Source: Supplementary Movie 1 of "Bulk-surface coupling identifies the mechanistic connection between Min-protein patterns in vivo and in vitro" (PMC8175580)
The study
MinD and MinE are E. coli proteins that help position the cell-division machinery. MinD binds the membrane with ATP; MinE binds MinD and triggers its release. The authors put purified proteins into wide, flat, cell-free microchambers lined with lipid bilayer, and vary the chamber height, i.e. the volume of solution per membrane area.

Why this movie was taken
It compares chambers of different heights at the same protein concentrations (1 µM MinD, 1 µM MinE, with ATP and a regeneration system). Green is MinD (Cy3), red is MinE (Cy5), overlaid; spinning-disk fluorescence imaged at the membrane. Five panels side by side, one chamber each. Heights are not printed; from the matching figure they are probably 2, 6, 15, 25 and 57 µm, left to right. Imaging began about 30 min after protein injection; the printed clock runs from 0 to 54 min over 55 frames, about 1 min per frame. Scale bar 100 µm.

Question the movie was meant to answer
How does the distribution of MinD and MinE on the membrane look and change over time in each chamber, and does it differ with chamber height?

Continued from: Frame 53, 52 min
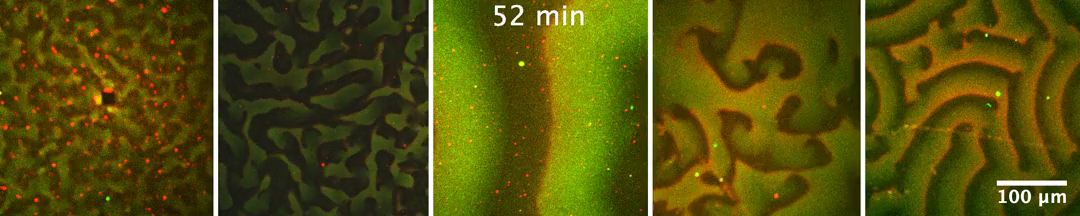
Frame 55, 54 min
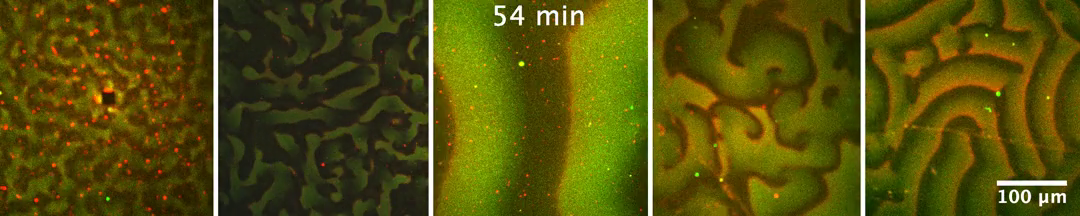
In the middle chamber, the MinD-MinE cycle has begun another, still slower round. A new MinE-rich rim entered at 53 min, about 11 minutes after the last. The leading rim now advances only about 13 µm per minute (0.2 µm/s), yet rim spacing remains near 175 µm. Since 35 min the wave has therefore slowed without changing its wavelength much, probably because loading and release have both lengthened. Ahead, the lower corner is again last to fill, while the rim is starting to outrun itself at the upper end, where MinD loaded earliest.

In the fourth chamber, the joined fronts expanded into a two-lobed bare rim by 53 min. Their MinE-rich bridge then vanished, leaving a wide arc filling with MinD around a small bare hook, another surviving spiral tip. This repeats the 48 min event after roughly 5 minutes.

The tallest chamber's waves still move more than half a wavelength per frame, with local breaks and reconnections. The second's domains are partway through another inversion, and the shallowest's patches again resemble those of 15 minutes earlier. All five chambers oscillate, so height differs in pattern and tempo rather than in whether the cycle runs, consistent with bulk volume shaping it.

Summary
MinD-ATP binds the bilayer and recruits MinE, which triggers MinD's release; the solution stores, mixes and recharges the protein between rounds. Where loading could be followed, a diffuse MinD-led edge came first, MinE's share then rose, and a sharp MinE-rich rim ended the bound phase. Every chamber cycles. In the shallowest, MinD patches and gaps exchange places over about 8 minutes and return after about 15, around fixed MinE-rich puncta. In the second, MinE-bordered domains invert and return every 4 min at first and 7 min late, dimming until about 27 min. In the middle chamber, rounds lengthened steadily from 3 min to 5 (19 min), 7 (35 min) and about 10–11 (54 min), as broad sweeps became bands and fronts slowed from roughly 1.5 to 0.2 µm/s. The fourth combined holes and spirals returning every 3–4 min, then became a network of curled, breaking fronts returning every 5. The tallest settled by 13 min into nested arcs about 46 µm apart, crossed by waves roughly every 1.5 min.

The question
The distribution differs with chamber height in pattern and tempo. The shallowest has small patches that exchange slowly; the second, inverting domains; the middle, near-field-wide loading and release that becomes broad bands; the fourth, spirals with local oscillation; the tallest, regular travelling arcs. At the start rounds are longest in the shallowest and shortest in the tallest; later the middle chamber breaks that order. The 0, 13 and 54 min frames show pattern type best; 45 against 48 min shows the second chamber inverting, 5 against 13 min the shallowest. The answer is clear for pattern type and for the slower cycles. It is partial for the tallest, where one-minute sampling leaves the speed open to whole skipped wavelengths. There is one chamber per height, the heights are inferred, and the first 30 minutes were not imaged. That bulk volume causes the differences is consistent with this movie but not proved by it.

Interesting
First, the middle chamber's cycle more than tripled in length, with rim spacing near 175–180 µm from 35 to 54 min, while the fourth slowed only modestly and the tallest not at all. MinE's signal relative to MinD on bound membrane roughly halved between 12 and 27 min, and MinE-rich puncta accumulated, so MinE may be lost to aggregates. But the ratio then stayed level while slowing continued, so this cannot be the whole cause, and Cy5 bleaching would look similar. Adding fresh MinE late, and imaging at lower light, would test this.

Second, late-loading corners usually cleared last, so release may follow each site's bound age rather than only spreading from neighbours. Several holes in the middle chamber reopened at one fixed surface feature, so they also show that the surface can seed release. I am fairly confident of the age rule; blocking a front with a membrane gap would test it.

Third, the tallest chamber's arcs look almost stationary every third frame, yet between successive frames most of the membrane changes state. They seem to step toward their MinE-rich rims, which trail in the middle chamber, so the true motion is probably outward, about 0.6 wavelength per minute (0.5 µm/s). Min waves on open flat bilayers ran at 0.6 ± 0.2 µm/s, and in confined chambers had a wavelength of 43 ± 6 µm (PMC5217063). Imaging every few seconds would decide.

